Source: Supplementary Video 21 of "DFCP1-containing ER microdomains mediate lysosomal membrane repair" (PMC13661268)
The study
The authors damage lysosome membranes in cultured human cells, mostly with the compound LLOMe, and use live imaging to study how endoplasmic reticulum (ER) proteins and lipid-transfer proteins behave.

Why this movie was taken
It follows two proteins in the same cell. U2OS cells lacking their own DFCP1 stably express mNG-DFCP1 (green; an ER-associated ATPase that binds the lipid PI3P). They were transiently transfected with VPS13C-Halo (magenta; a lipid channel protein), so cells may differ in magenta signal. White in the merge means overlap. LLOMe (250 µM in the matching figure) is present; whether clock zero is the moment of addition is not stated. Left: merged overview, with an arrow in frame 1 at the event shown in the insets. Right, top to bottom: enlarged merge, mNG-DFCP1, VPS13C-Halo. There is no separate lysosome or nuclear marker. Images every 10 s; printed clock 0 to 400 s. Scale bars 5 µm (overview), 2 µm (insets).

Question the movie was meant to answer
How are DFCP1 and VPS13C distributed relative to each other, and how does this change over time during LLOMe treatment?

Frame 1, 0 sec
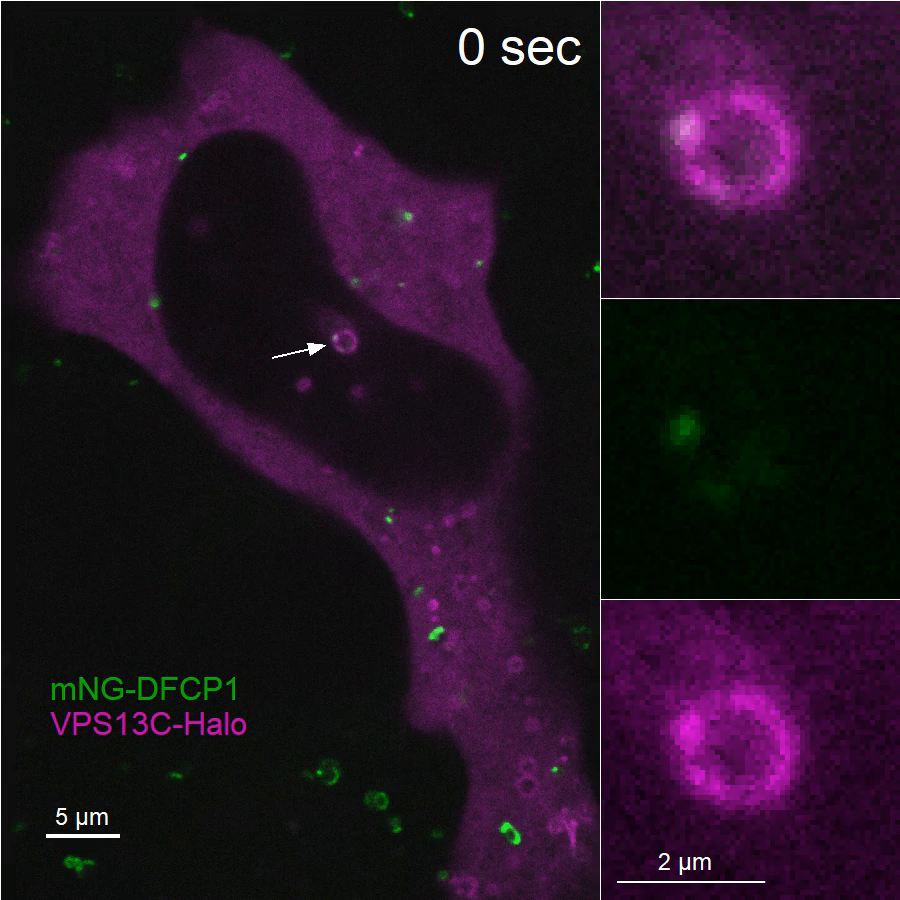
Lysosomes are acidic, hydrolase-filled organelles whose limiting membrane must stay sealed. LLOMe accumulates inside them, where cathepsin C converts it into membrane-disrupting polymers. In other work, VPS13C bridges the ER and Rab7-positive late endosomes or lysosomes, is recruited within minutes to damaged lysosomes [PMC12081312], and is thought to channel bulk lipid between the two membranes. DFCP1 binds PI3P through its FYVE domains, associates with the ER, and is best known from omegasomes, where autophagosomes form [PMC10329651]. The experiment asks whether these proteins occupy the same membrane sites, and in what order.

VPS13C already coats the marked vesicle, about 1.6 µm across and probably a damaged lysosome, as a nearly complete ring. A small subset of lysosomes carries VPS13C even without LLOMe [PMC12081312], so the ring alone does not prove injury, but the many DFCP1 structures suggest that treatment is well under way. DFCP1 concentrates in one spot on that rim, where VPS13C is also enriched, with only faint signal elsewhere; this may be a local PI3P-rich or ER-contact site. The vesicle probably lies over or under the nucleus, the large zone that excludes VPS13C. Much VPS13C remains cytosolic, while other vesicles in this cell carry VPS13C rings with little DFCP1, and some bright DFCP1 patches show little VPS13C. Neighbouring cells, apparently expressing little or no VPS13C-Halo, also form DFCP1 rings, so DFCP1 recruitment does not appear to require the tagged VPS13C.

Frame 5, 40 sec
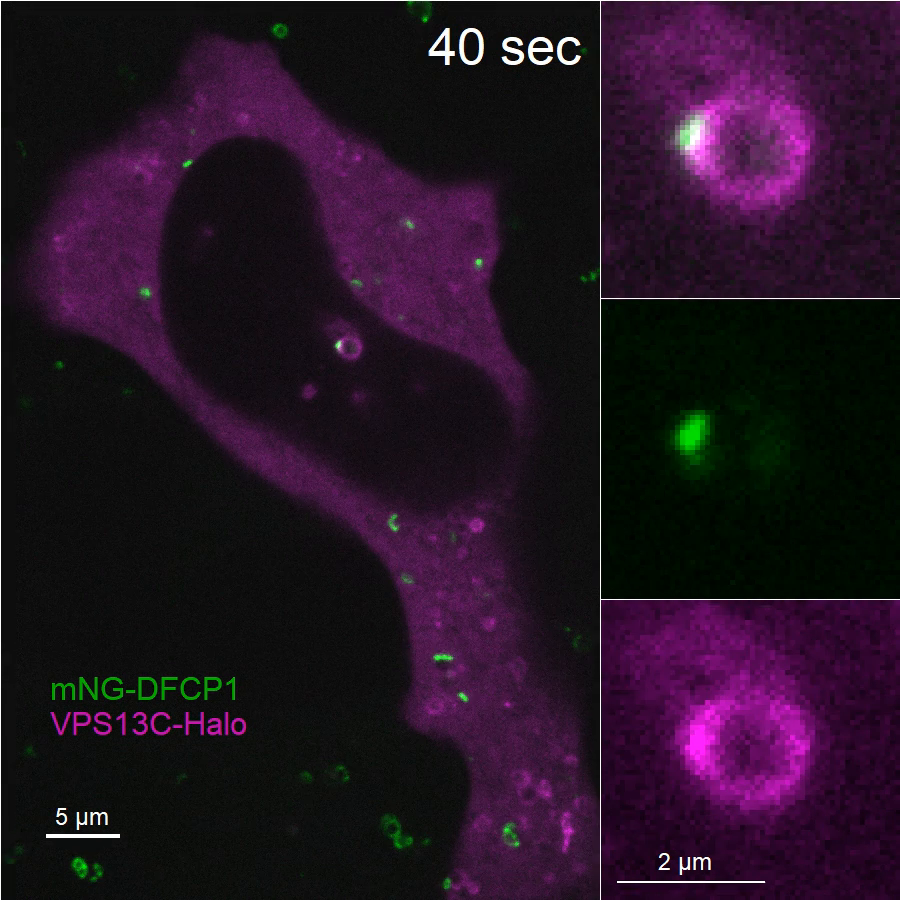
DFCP1 is building up at a single site on the damaged vesicle rather than spreading around it. Over 40 s its total signal on the vesicle about doubles as the spot brightens and lengthens along the rim, while a fainter DFCP1 patch nearby draws close to the spot and is no longer distinct by 30 s, so it may have merged with it or left focus. VPS13C intensifies at the same place while the rest of its ring persists, perhaps slightly dimmer, so the two proteins are becoming co-enriched in one domain. This is unlikely to be bleed-through, because equally bright DFCP1 structures elsewhere carry little VPS13C. DFCP1 sits about 0.1 µm outside VPS13C here, which could place it on apposed ER, but such a small offset could also come from channel registration or vesicle movement. In a companion movie, LLOMe with the VPS34 inhibitor SAR405 did not raise DFCP1 spot numbers as LLOMe alone did, so newly made PI3P is a likely cue, though it is not labelled here.

Elsewhere, one strongly DFCP1-positive structure appears as a rod, then a ring, then a rod again. In a companion movie DFCP1 takes similar rod and ring forms on a LAMP1-positive vesicle, so this is probably a DFCP1 domain on another lysosome changing view, although an omegasome cannot be excluded.

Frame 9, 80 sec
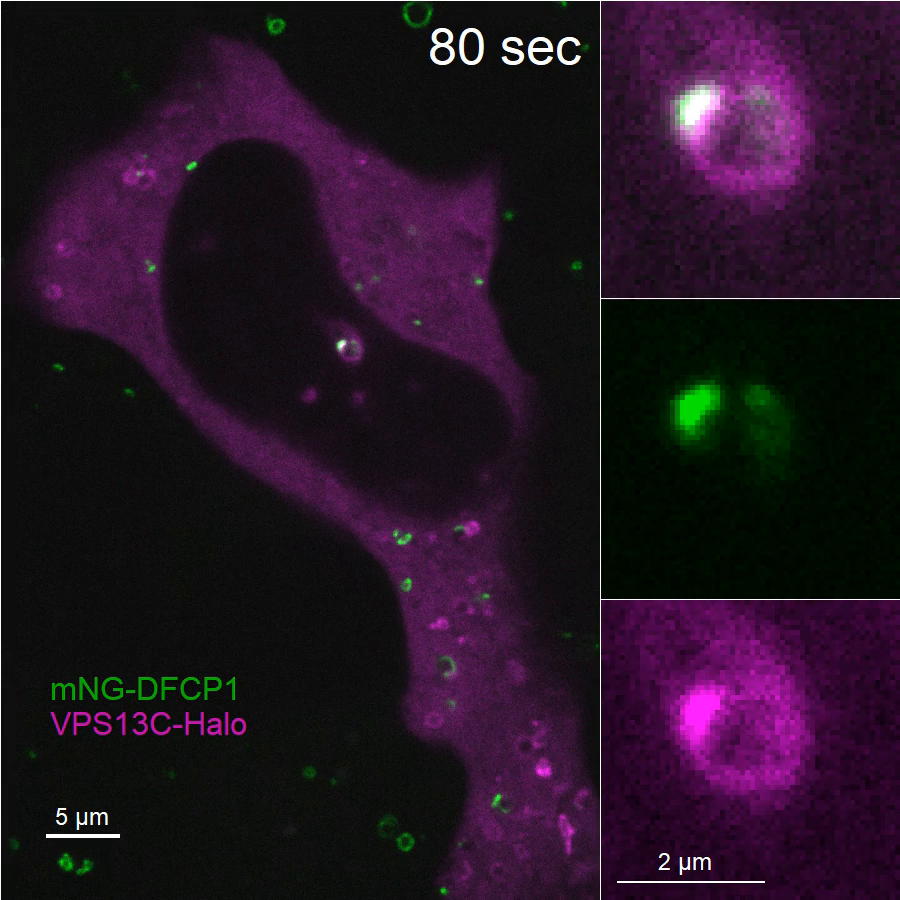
VPS13C is becoming polarised on the damaged vesicle. It intensifies steadily in the DFCP1 domain, while the rest of its ring dims and blurs, turning a fairly even coat into a bright cap with a weak ring. Bleaching cannot explain gain at one site. VPS13C may be moving along the membrane into the cap, or leaving the rim while cytosolic VPS13C binds there; vesicle tilt could contribute to the dimming, since the outline also becomes oval. DFCP1 stretches along the rim at 50 s, then forms a thicker, more compact patch by 70–80 s, largely overlapping the VPS13C cap.

A second DFCP1 domain is also building across the opposite side, from a barely visible haze to a broad, faint patch by 80 s. VPS13C shows no matching concentration there, so DFCP1 can accumulate without local VPS13C enrichment, and may precede it.

Elsewhere, the DFCP1 rod becomes an open ring, which fits a curved sheet turning or wrapping a vesicle.

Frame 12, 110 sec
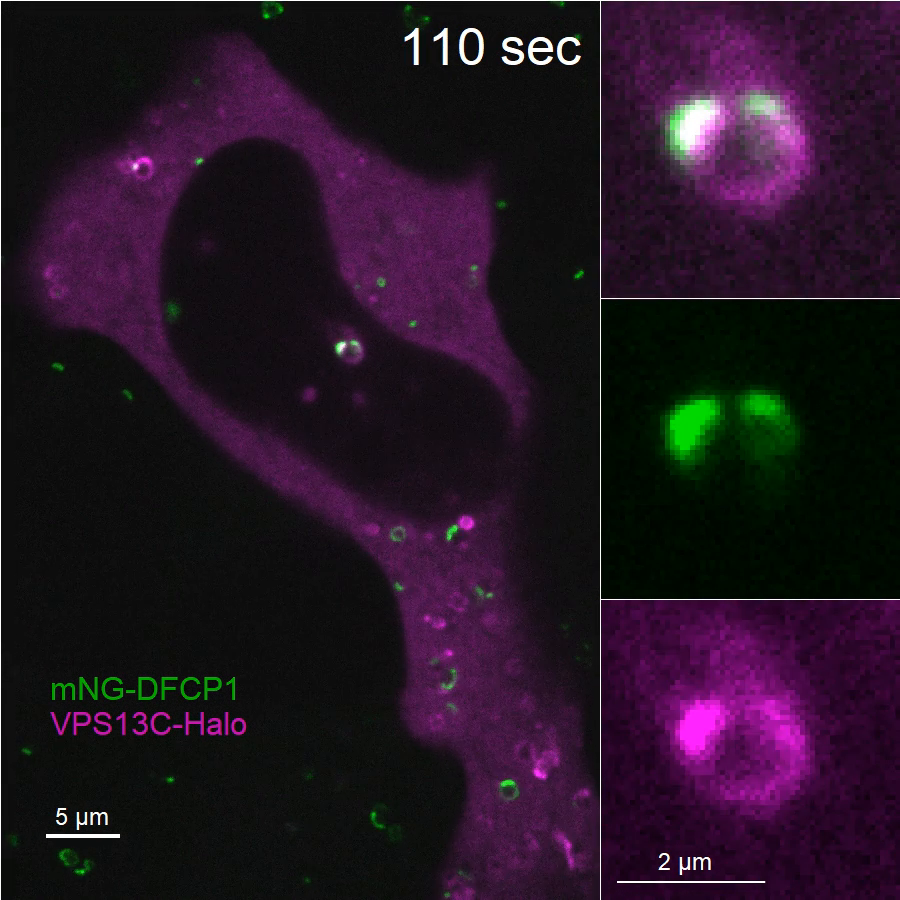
The damaged vesicle is now organising a second DFCP1 domain, and VPS13C appears to be following. The diffuse DFCP1 haze opposite the first cap brightens and condenses into a compact crescent on the rim by 110 s, with a fainter tail. VPS13C, previously even on that side, becomes modestly enriched along the adjacent rim from about 90 s, overlapping the DFCP1 only in part. This supports DFCP1 arriving first here, though VPS13C already coated the membrane, so the later step is local concentration rather than first recruitment. Both could be responding to the same lipid or ER-contact change; the order does not show that DFCP1 recruits VPS13C.

The first DFCP1 domain enlarges, extending along the rim at 100 s. DFCP1 still sits slightly outside the VPS13C cap there, but not at the second site, so this offset is weak evidence for an ER-facing layer. A gap separates the two domains, so DFCP1 is growing from discrete sites rather than coating the vesicle uniformly.

Across the nucleus, a second vesicle gains a bright VPS13C ring between 80 and 110 s with a small DFCP1 spot on it, so VPS13C recruitment may be under way there, unless the vesicle is moving into focus. In the cell's lower arm, a DFCP1 rod brightens beside a VPS13C-coated vesicle with little overlap, so proximity alone does not produce co-enrichment.

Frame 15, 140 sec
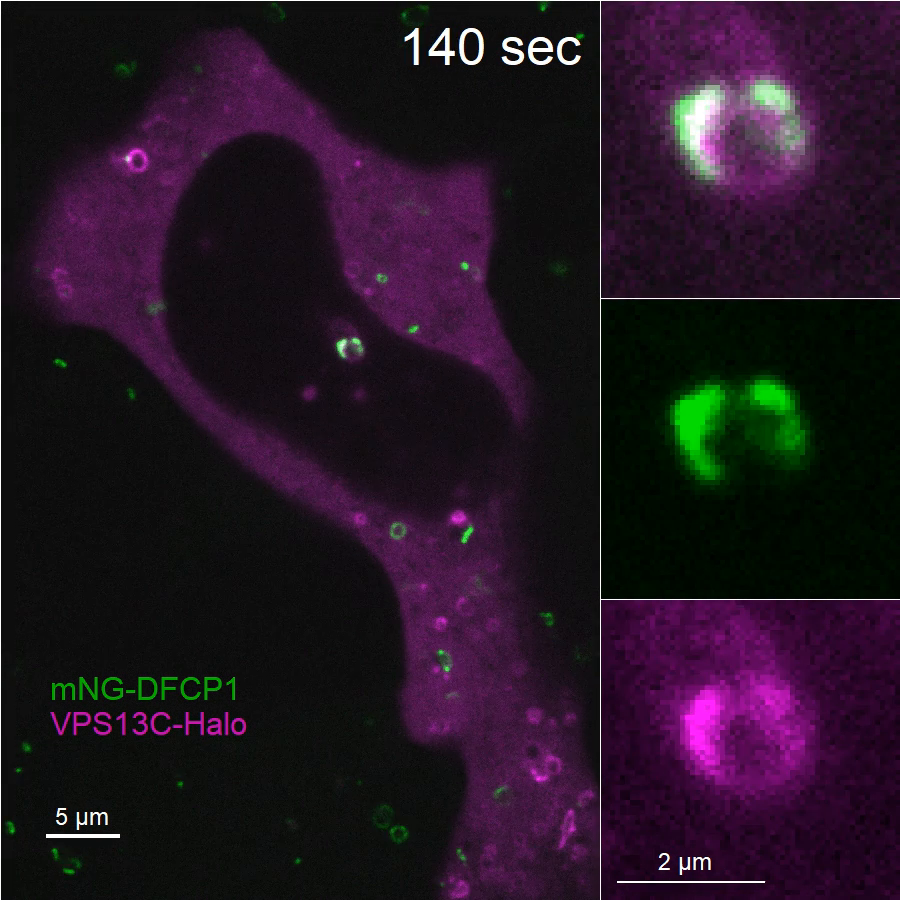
DFCP1 is now spreading along the damaged vesicle from both established sites. The first domain changes step by step from a compact patch at 110 s into a long crescent with a tapering tail along the rim. The second extends down its own side, its tail sharpening from haze into a rim-following arc by 130–140 s. The far rim and the gap between the domains stay poor in DFCP1, so growth appears to proceed mainly from domain edges, as expected if a PI3P-rich zone or an ER contact is expanding, although neither is labelled.

VPS13C reorganises with it. Its first cap elongates beneath the DFCP1 crescent and is less intense at 140 s, perhaps as the same pool spreads over more membrane. On the opposite side, it forms a clearer focus by 120–130 s that overlaps DFCP1, supporting the delayed local enrichment noted earlier, but this focus is more diffuse at 140 s and may be transient. VPS13C dims along the far rim, increasing its polarity.

In the lower arm, the DFCP1 rod reorients while staying beside its VPS13C-positive neighbour, still without mixing.

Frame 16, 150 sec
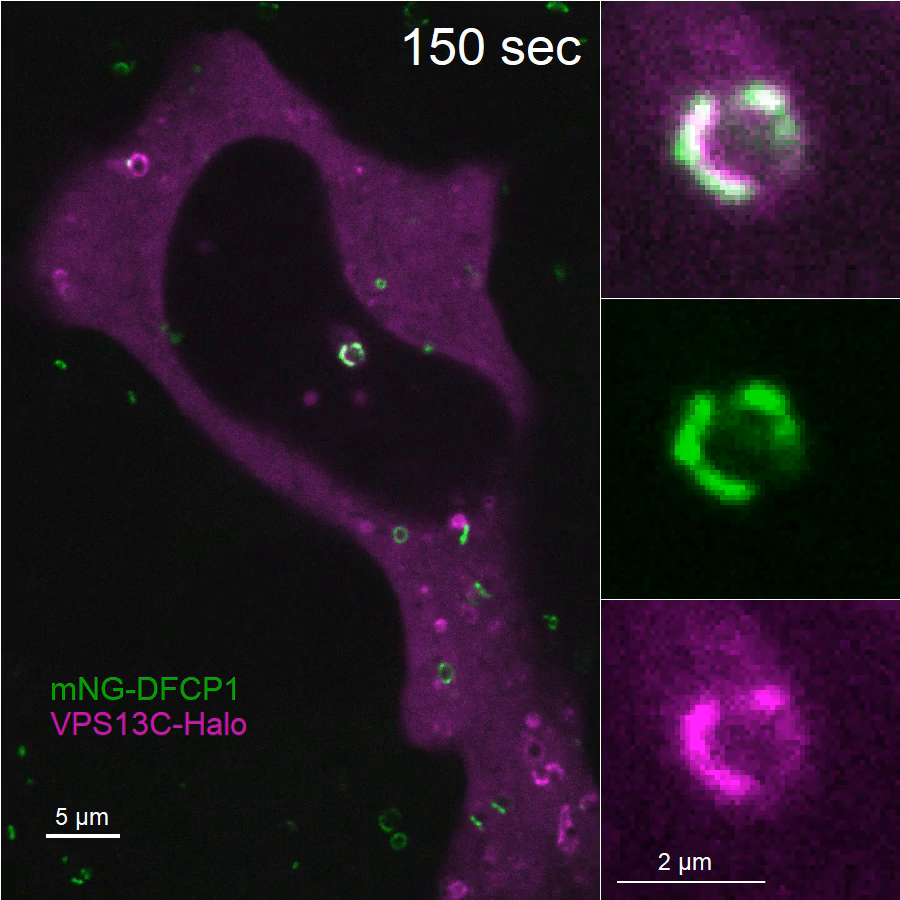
The two proteins now extend together around the damaged vesicle. In 10 s the first DFCP1 domain changes from a thick crescent into a longer, thinner arc, its tip advancing roughly half a micrometre onto rim that was DFCP1-poor at 140 s. VPS13C brightens along the same stretch, reaching nearly the same endpoint, so any lag here is shorter than the frame interval, unlike at the second site. The thinning suggests that existing protein is spreading along an expanding PI3P-rich or ER-contact zone, perhaps with new recruitment. A tilt turning a broad cap edge-on could also contribute. DFCP1 lies about 0.1 µm outside VPS13C along this arc but not at the second site, so the offset could be channel registration rather than a separate ER-facing layer.

At the second site VPS13C sharpens again into a bright focus overlapping the DFCP1 crescent, so its diffuseness at 140 s was not lasting loss and probably reflected focus or movement. VPS13C stays weak where DFCP1 is sparse, along the rim below the second domain, and the two domains remain separate.

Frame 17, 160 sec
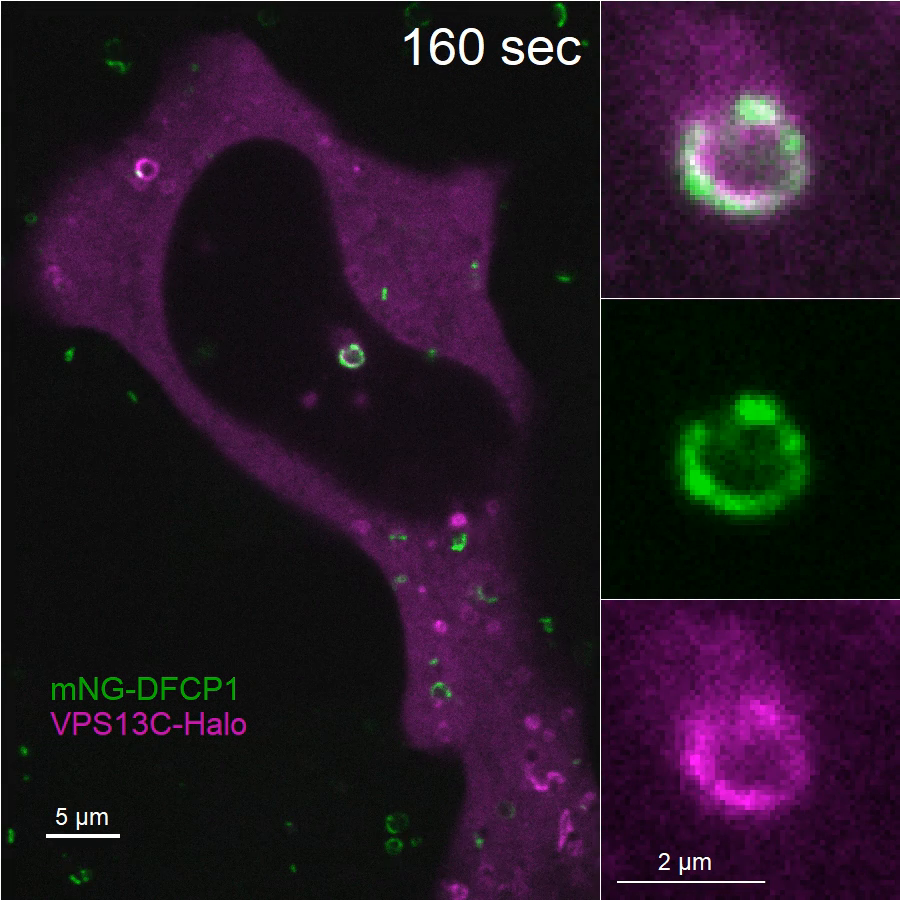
DFCP1 has now joined its two domains across the far rim, forming an almost complete ring around the damaged vesicle, and its total signal there is the highest so far, nearly nine times that at 0 s. Within 10 s, the advancing arc and the tail of the second domain meet on membrane that was DFCP1-poor at 150 s, while the original gap between the two caps stays comparatively sparse. The earlier cap becomes thinner and less uniformly bright as the ring closes, which fits spreading of bound protein plus some new recruitment. A change in tilt could also bring more of the rim into focus, since the outline is rounder.

VPS13C becomes less polarised in this view: its bright arc weakens and extends along the newly DFCP1-positive rim. Its total around the vesicle has changed little since the start, so VPS13C seems mainly to be rearranging while DFCP1 is newly recruited, although the brightest caps are display-saturated. The match is incomplete, because the compact DFCP1 patch at the second site now sits outside a diffuse VPS13C focus.

Elsewhere, a small DFCP1 ring beside the nucleus now appears as a short rod, supporting the idea that rings and rods are views of the same turning structure.

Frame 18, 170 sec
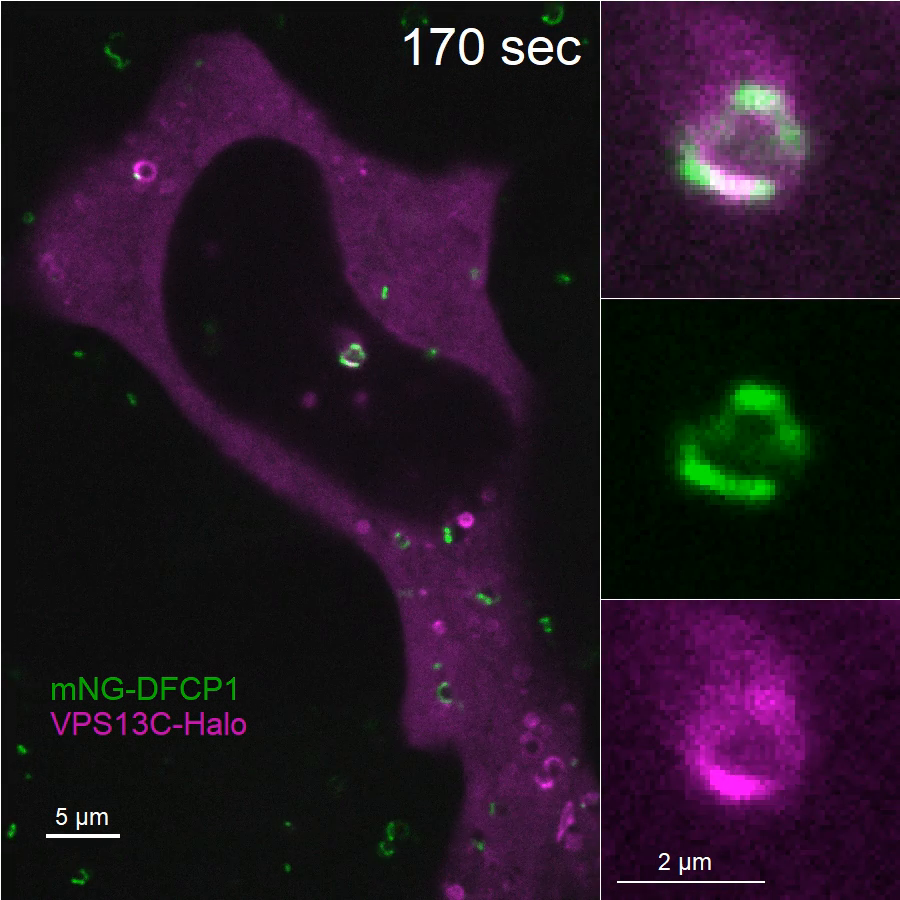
The near-complete DFCP1 ring does not persist: on the damaged vesicle, DFCP1 is again split into separate domains. The first is now a dense, flattened arc ending abruptly where the two met at 160 s, and its extension up the opposite flank has faded. The compact second patch and its tail remain. VPS13C re-concentrates strongly in the middle of the arc while staying weak around most of the rim, with only a diffuse focus near the second patch. DFCP1 reaches beyond the VPS13C peak at both ends, so VPS13C is enriched within a wider DFCP1 domain.

The joining at 160 s may have been partly a matter of view, because the outline has also become shorter and more angular, so tilt or deformation probably contributes. Clustering on an ER contact or PI3P-rich patch remains possible.

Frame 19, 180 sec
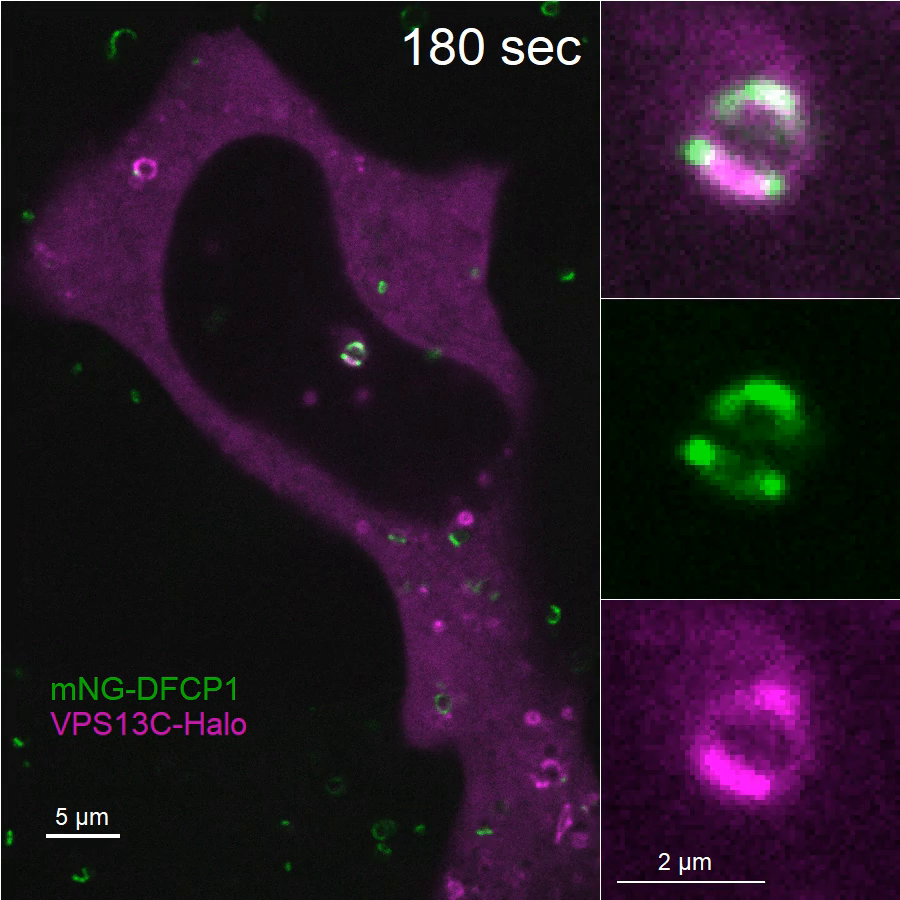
DFCP1 and VPS13C are sorting apart within the first domain. DFCP1, a continuous arc at 170 s, is now concentrated in two bright spots at its ends with only a dim band between, while VPS13C fills that middle as a broad, bright bar. Loss of DFCP1 from the centre as VPS13C stays high argues against a simple focus change. Two spots flanking a bar are what an optical section through a ring would give, so DFCP1 probably lines the perimeter of a VPS13C-rich patch, as it rings omegasomes in autophagy. VPS13C could crowd DFCP1 outward, or DFCP1 may favour the patch's edge; tilting of an existing ring could produce the same switch within 10 s.

At the second site DFCP1 lengthens from a compact patch into a smooth crescent, and VPS13C brightens beneath one half of it, supporting its delayed concentration there. This site still shows overlap, so the segregation is local so far.

